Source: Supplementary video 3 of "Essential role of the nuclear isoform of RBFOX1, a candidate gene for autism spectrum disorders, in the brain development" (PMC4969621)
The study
The authors put RNAi plasmids into cells lining the ventricles of mouse embryos by in utero electroporation, to knock down the nuclear isoform Rbfox1-iso1, and examine the position, movement, shape and electrical properties of the resulting cortical neurons.

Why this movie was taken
It is the control for a pair of movies of neurons in the cortical plate; the other shows knockdown cells. Embryos were electroporated at E14.5 with EGFP plus a control RNAi vector against luciferase, which has no target in the mouse. Coronal slices 250 µm thick were cut at E16.5, cultured and imaged by confocal microscopy in the primary somatosensory cortex. EGFP (green) labels electroporated cells; unlabelled cells are not visible. Single panel. About 10 focal planes (about 50 µm) are merged per frame. The methods give one stack every 8 to 15 min for 24 h; the exact interval for this movie is not stated. No clock or scale bar is visible. The white arrowhead is not explained; it probably marks a followed cell.

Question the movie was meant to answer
How do the position and shape of control neurons in the cortical plate behave over time?

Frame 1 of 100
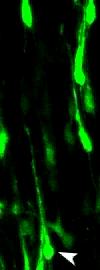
These are young excitatory neurons, probably bound for the upper layers, caught on their climb through the cortical plate. Progenitors lining the ventricle took up the plasmids at E14.5, and their daughters now carry EGFP; the radial glial fibres and neighbouring neurons they move among are mostly unlabelled and so unseen. In other work, such neurons leave a multipolar stage, become bipolar and locomote along radial glia. The leading process extends and grips the fibre, a dilation forms at its base, then microtubules, dynein and actomyosin bring the nucleus forward in steps [PMC5532600], and the rear follows. Rbfox1-iso1 regulates splicing in the nucleus; because the luciferase RNAi has no mouse target, these cells should show migration with Rbfox1 intact, the baseline for the knockdown.

Most bright cells are already bipolar and radially aligned, with spindle-shaped somata. The arrowed neuron sends a long, slender process some four to five soma lengths ahead, while its rounded soma still sits deep in the field. Higher cells trail hair-thin rear processes, probably nascent axons, which suggests that the pia lies toward the top. Several somata line up in file, consistent with a shared glial route. One dimmer deep cell has a bent, angled process and may be less polarised. A single frame cannot tell which cells are moving or paused.

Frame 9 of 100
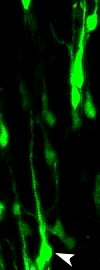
The neurons advance in separate nuclear steps, and the lower bright cell in the right-hand file completes one. Its leading process first bulges just ahead of the soma. In other migrating neurons, such a dilation holds the centrosome and Golgi, before dynein and actomyosin bring the nucleus up. Here the bulge grows and merges with the soma, which elongates, slides into the process and stops behind the cell ahead, more than a soma length on. That cell barely moves, so the gap closes because the follower steps while the leader pauses. The follower's thin process tip hardly advances but bends sideways, suggesting exploration while the soma catches up.

The arrowed neuron is in another phase: its leading process extends and thickens near the soma, but the soma stays put, probably before a step. A second bright soma climbs beside it. The upper-left cell moves upward out of view, trailing fine processes, which supports the pia lying that way. The bent deep cell has not advanced.

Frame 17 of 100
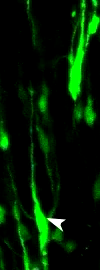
The arrowed neuron now takes the step it was preparing. Its soma stays put through frame 10, but by frame 12 its bulk has moved about one soma length into the thickened leading process as a spindle, which fits fast nuclear pulling by dynein and actomyosin. A narrow neck divides this spindle from a second body behind it, probably the second bright soma, which holds its level until about frame 15 and then climbs until the two nearly merge by frame 17. Two neurons thus appear to share one track but step at different times; because they overlapped beforehand, the movie cannot show directly which of them moved ahead. The arrowed leading tip advances nearly as far as the soma, so the process is renewed in front while the cell body follows. The fine side processes hold their place as the soma reaches them; they could be its own branches, the second cell's, or neighbours' processes crossing it.

Two dimmer neurons ahead also step and elongate between frames 10 and 12, then pause. A soma beside the right-hand file meanwhile slips slightly backward, so tissue drift cannot explain these advances.

In the right-hand file, the follower slides further along its leader until their outlines merge. Its sideways process loops backward and then shortens and fades, probably an exploratory branch being withdrawn. The bent deep cell still does not advance.

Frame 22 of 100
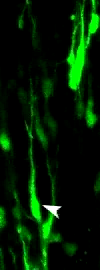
The two neurons travelling in file part company: the arrowed cell pulls ahead while the second soma lags behind, and by frame 22 a gap separates them. The arrowed soma now rises steadily rather than in one jump, and the second soma's rear keeps lifting more slowly behind it. The curved side process to the right now runs into the second soma and is probably its leading process. That process straightens and thickens near its soma, so the follower appears to be leaving the arrowed cell's path for a neighbouring one, perhaps another radial fibre, which is unlabelled.

The arrowed neuron's leading tip first advances. At frame 21 the process swells partway along, and by frame 22 a short branch projects there, probably exploratory protrusion from a local build-up of membrane and cytoskeleton.

At the upper left, a fine branch grows downward and ends in a bulb, suggesting a growth cone, perhaps of a nascent axon. The merged right-hand pair climbs slowly, while the somata just below it stay nearly still.

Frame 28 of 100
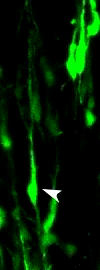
The arrowed neuron keeps locomoting. Its soma climbs about half to two-thirds of a soma length, fastest around frames 23-24 and then in small increments, shortens into a teardrop and leaves a thin trailing process behind. The fine branching on its leading process hardly moves, so the soma closes on it and the stretch between shortens. This fits a nucleus drawn toward an anchored leading process, probably by dynein along microtubules with actomyosin helping at the rear.

The follower is in the preparatory phase: its soma rear barely moves while the base of its leading process thickens and lengthens, as if cytoplasm were filling it before a nuclear step. Its finer tip forks by frame 23, and one arm later fades, probably exploration. It still tracks beside the arrowed cell, supporting a separate route.

In the right-hand file, the merged mass rises and separates into two somata side by side, so the follower is probably passing its leader. The upper-left presumed growth cone advances until frame 24, then its branch fades, either retracting or leaving the imaged depth.

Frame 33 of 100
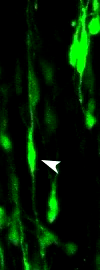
The arrowed neuron completes a clear two-stroke nuclear step. By frame 29 the base of its leading process swells while a remnant bulge stays at the soma's rear. By frame 31 that bulge has been absorbed and the cell is a spindle, which keeps gliding through frame 33, about one soma length in all. The point where the leading process narrows hardly moves, so the soma again closes on it, while the straight trailing process lengthens behind, probably part of the nascent axon. This fits dynein pulling the nucleus into the dilation, with actomyosin probably squeezing the rear.

The follower makes only a small advance. Between frames 29 and 31 its rear lifts by about a third of its body length, clear of the dim, branched cell below, which stays put; then its rear holds while its body straightens and begins to shorten from the front. The nucleus has probably not yet entered the column ahead. Its fine leading process lengthens until frame 31, then fades, either withdrawing or leaving the imaged depth.

In the right-hand pair, the left soma's rear rises past its partner's, supporting overtaking. The soma below them remains paused, so these cells step independently.

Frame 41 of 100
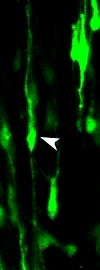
The arrowed neuron finishes its step and then reloads for another. Its soma glides up until about frame 36, then nearly stalls, rounding up while the base of its leading process thickens and brightens ahead of it by frame 41. This probably means cytoplasm, with the centrosome and its organelles, is refilling the process before the next nuclear pull. An oblique branch just ahead of the soma brightens around frame 36 and is gone by frame 40, probably pruned so that one leading process remains.

The follower pauses in place but explores: its leading process forks again, and both arms lengthen by frame 40. One points toward the arrowed cell's trailing process, the other straight up, so its choice of route looks less settled than I suggested.

The right-hand pair barely moves, and its outlines merge again, leaving the overtaking unresolved. Its rear process extends to a hooked tip by frame 37, then shortens, consistent with a nascent axon's growth cone probing and retracting.

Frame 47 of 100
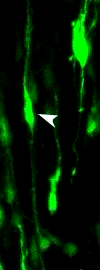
The arrowed neuron spends the energy of its reload in another nuclear step, which supports my reading of the thickened process as preparation. Its soma only creeps through frame 45, then jumps into the process by frame 46 and becomes a slanted spindle, while the thin trailing process lengthens behind it.

The follower settles its choice of route. Its arm toward the arrowed cell's trailing process breaks up and is nearly gone by frame 45; the upright arm persists, and its base swells into a distinct bulge while the soma's rear stays almost still. Cytoplasm and probably the centrosome are entering this arm, favouring the separate route after all.

The right-hand pair condenses into one compact mass, so overtaking remains unresolved. Its rear process regrows from frame 42, briefly splaying at its tip, then advances steadily away from the pia, strengthening the case for a nascent axon with a growth cone. The cell above steps out of view.

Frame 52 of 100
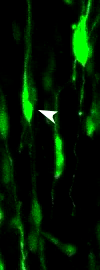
The follower makes the nuclear step its bulge foreshadowed. The neck between soma and bulge widens while the rear only creeps through frame 49. The rear then lifts faster, the soma compacts into a teardrop by frame 50, and it elongates into the upright process by frame 52, about one soma length on. This fits dynein drawing the nucleus into the dilation and actomyosin probably squeezing the rear, where a thin trailing process is left. The leading tip bends sideways, so it is still exploring.

Below, a dim rounded soma elongates at frame 51 and climbs along the arrowed cell's trailing process, probably on a shared radial fibre. Its departure shows the "branched" cell was overlapping neurons; the angled process belongs to the deep cell, which stays put.

The arrowed soma creeps, tapers into its leading process and sprouts a second fine rear branch. The right-hand pair's presumed axon advances until about frame 50, then stalls; a second rear process extends, then shortens.

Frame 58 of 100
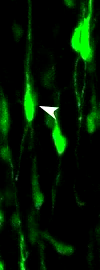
The follower finishes its nuclear step and brakes. Its rear lifts quickly by frame 53, slows, and stops by about frame 55, leaving a trailing process whose far end stays nearly fixed. The soma then compacts, bulging on one side, and the base of its leading process swells by frames 57-58, probably a reload. The dim neuron below makes a shorter jump by frame 53, then creeps. The arrowed soma is nearly stationary, though its new rear branch extends, fades and regrows.

The right-hand mass opens into two somata side by side, each apparently with its own rear process, so I was probably wrong to assign both to one presumed axon. The longer one retracts until frame 55, then regrows behind a bulbous tip. The other's tip advances alongside it until they meet, suggesting that one nascent axon follows the other.

The deep cell finally stirs: its soma elongates into its angled process, perhaps starting a nuclear move.

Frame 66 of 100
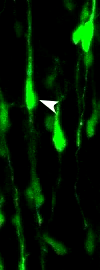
The arrowed neuron remodels its rear, then resumes its climb. While its soma stays parked through frame 63, the oblique rear branch shortens and fades. A new short sprout appears beside it at frame 59, and from frame 61 a bright bulb leaves the soma's base and travels away from the pia, passing the dim neurons below between frames 64 and 66. This could be a second growth cone following the trailing process, or a bulge moving along that process, like the growth cone-like actin waves of cultured neurons [PMC5741660]; EGFP cannot separate them. One rear outgrowth is thus withdrawn as another is fed. A fine sideways process spans the gap to a neighbouring soma around frames 62-65. The soma shifts forward from frame 64, less than half a soma length, and slows.

The follower has not stepped. Its side bulge smooths away into a teardrop and the base of its leading process thickens while the rear barely moves, so the reload I suggested is still under way.

Below, a second dim neuron climbs and draws level with the first, which has paused, supporting a shared radial route. The deep cell's soma slides into its angled process by frame 61, then stops: a short nuclear move, confirming that it is motile.

In the right-hand pair, the right soma creeps upward as the left tilts. The longer presumed axon advances past its earlier reach and then stalls, while the shorter one extends along it, consistent with one following the other.

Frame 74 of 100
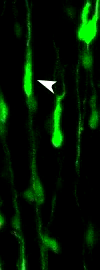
The arrowed neuron makes a slow nuclear step. Its soma creeps until about frame 70, then slims and slides clear of a dim body that stays behind. That body holds its position, so it is probably a fainter neuron the arrowed soma had been overlapping rather than cytoplasm left at its rear.

The follower's reload deepens: the base of its leading process fills into a thick column while the rounded rear, probably holding the nucleus, only creeps. Beyond a sharp sideways kink, fine forked arms are still probing, so I was premature in calling its route settled.

In the right-hand pair, a second thick leading process emerges, supporting two cells side by side. Their presumed axons behave independently: the shorter advances behind a bulbous tip until frame 70, stalls, then retracts by frame 73, while the longer extends past the dim deep soma. They can share a path without sharing growth control.

The deep angled cell shortens toward the radial file, probably joining that track.

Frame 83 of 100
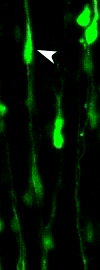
The arrowed neuron runs a full locomotion cycle: its soma climbs quickly and compacts into a teardrop by frame 77, slows while the base of its leading process thickens, then slides forward as a spindle by frame 83. The dim body stays behind again, supporting a separate neuron.

The follower instead stalls. Its rear holds still while the thick column ahead shortens into a lobe beside the soma and the distal kink straightens. Its cytoplasm probably flows back, so this reload may have failed, though the nucleus could still enter the lobe.

In the right-hand pair, the left soma moves into the second thick leading process and separates ahead of its stationary partner, resolving the overtaking. The shorter presumed axon regrows rapidly from frame 75, its tip bulbous, then splayed at frame 80, before leaving view, as expected of a growth cone.

The deep cell swings upright beneath the follower's trailing process, so my guess that it was joining the arrowed file now looks doubtful.

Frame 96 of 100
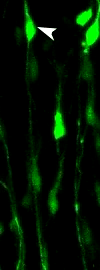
The arrowed neuron completes the nuclear step it had begun by frame 83 and then parks. Its soma climbs until frame 87, fastest around frames 85-87, then holds its level while the spindle shortens and bulges sideways, with only a thin trailing process behind. This could be an ordinary pause or arrival near its destination. The dim body below now climbs beside that process, confirming a separate neuron. Lower on the same track, a bright bulb runs rearward below the paused dim neurons by frames 88-89, perhaps another growth cone or travelling bulge.

The follower's reload did not fail, as I had suggested. The neck between rear and lobe disappears by frame 85, the rear lifts mainly between frames 89 and 92, and the soma condenses into a teardrop. The nucleus probably entered the lobe, but the advance is under half a soma length. One fine leading arm reaches toward the arrowed neuron by frame 92, then fades.

The deep neuron makes its clearest step, mostly between frames 89 and 94. Its leading process now ends beside the follower's short tail, so I probably mistook part of it for the follower's trailing process. The right-hand pair stays put.

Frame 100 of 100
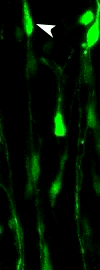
The arrowed neuron appears to end its pause and begin another step, so it may not yet have reached its destination. From frame 98 its sideways bulge disappears and the soma slims into a spindle; the rear lifts by frame 100, but only by about a fifth of a soma length, as the leading process thickens, perhaps as the nucleus is squeezed into it.

The follower barely moves its soma but probes again: its leading process splits into two arms. The faint, beaded one appears by frame 97; the one toward the arrowed neuron's path thickens into a blunt tip by frame 100, so its route remains open. The deep neuron steps too, its bulk moving into its leading process between frames 98 and 100 while the process tip holds and a tapered rear follows. The dim neurons on the arrowed cell's track creep upward, and the right-hand pair stays put.

Overall, these control neurons stay bipolar and radially aligned, advancing in independent steps and pauses while their leading tips explore. Any effect of Rbfox1-iso1 loss needs the knockdown movie.

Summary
Newborn excitatory neurons climb toward the presumed pia. In other work, such cells extend a leading process along radial glia and form a dilation ahead of the soma that holds the centrosome and Golgi; dynein and myosin II then help bring the nucleus forward [PMC5532600]. The movie shows the swelling and soma movements; EGFP does not show the motors, centrosome or glia. The paper's control video 5, which marks centrosome and nucleus, shows the centrosome marker ahead of the nuclear one in the frames viewed, at varying distance.

The arrowed neuron climbs roughly seven to nine soma lengths, depending on how its changing length is counted, with clear steps at frames 10-12, 29-34, 45-46, 74-77 and 81-87 and a smaller shift at 63-66. It stays parked from about 49 to 63 and from 87, and may start another step at 98. Its neighbour leaves the shared file around 22-33, steps at 47-55, and makes only a partial advance at 85-92 while its leading tip forks. The deep neuron scarcely moves until about 58, then steps mainly at 89-100. The right-hand pair slows after about 28, climbs again at about 56-73, and separates by 83, while rear processes, probably axons, extend away from the pia. The interval is unstated; 8-15 min per frame would make the movie about 13-25 h.

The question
The movie answers this partly. Control neurons in the cortical plate move toward the presumed pia in separate steps and pauses, on their own schedules. They stay mostly bipolar and radially aligned; somata alternate between compact or teardrop shapes and spindles. Frames 1, 28, 47, 74 and 100 show the arrowed cell's net climb; 29-33 show one step, 47-52 the follower's, and 83-100 late variation between cells. Shape is not fixed: leading tips fork and rear branches come and go. Some right-hand neighbours slip slightly backward early on, so the climbs are not tissue drift. Speeds cannot be given without a scale and interval, few cells can be followed, overlapping cells blur some identities (including which of two somata led at frame 12), and final positions are unseen. In the paired knockdown movie, with the same number of frames and image size, the arrowhead moves about half as far; that is one cell in each, with scale and interval unverified, so it fits slower migration but does not establish it.

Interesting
1. Forking may slow climbing. The follower forks while nearly parked at 34-43, steps at 48-54 after one arm is lost, and gains little after frame 74 while forked again; the arrowed cell, with one dominant process, then advances about two to two and a half soma lengths. Against this, the arrowed cell kept climbing with a side branch on its leading process at about 22-36. Competing arms could divide traction or delay route choice. Confidence is low, as this is essentially two cells. Test: score forks against step timing in many neurons with labelled radial glia, then ablate one arm.

2. Rear processes grow while somata are nearly parked. Beneath the right-hand pair, two presumed axons share a path but extend and retract independently (frames 52-83), suggesting contact guidance with separate growth control. A bright bulb also leaves the parked arrowed soma at 61-66 and moves rearward along its trailing route, and more run along that track at 68-71 and 88-89. These may be growth cones, or bulges like the actin waves that travel from the soma along neurites in culture [PMC5741660, PMC5372798]. The movement is clear; which cell owns each bulb, axon identity and contact are uncertain. Test: two-colour sparse labelling with an F-actin reporter, axonal markers, and ablation of the longer process.

3. A preparatory swelling need not lead straight to a step. The follower's thick column shortens into a lobe by frame 83, before a partial advance. Nuclear coupling may have been delayed: in other work, suppressing dynein or Lis1 leaves dilation formation intact but widens the gap between centrosome and nucleus [PMC5532600]. Confidence is moderate for the shape change, low for the cause. Test: image centrosome, nucleus and myosin together, and perturb dynein acutely.

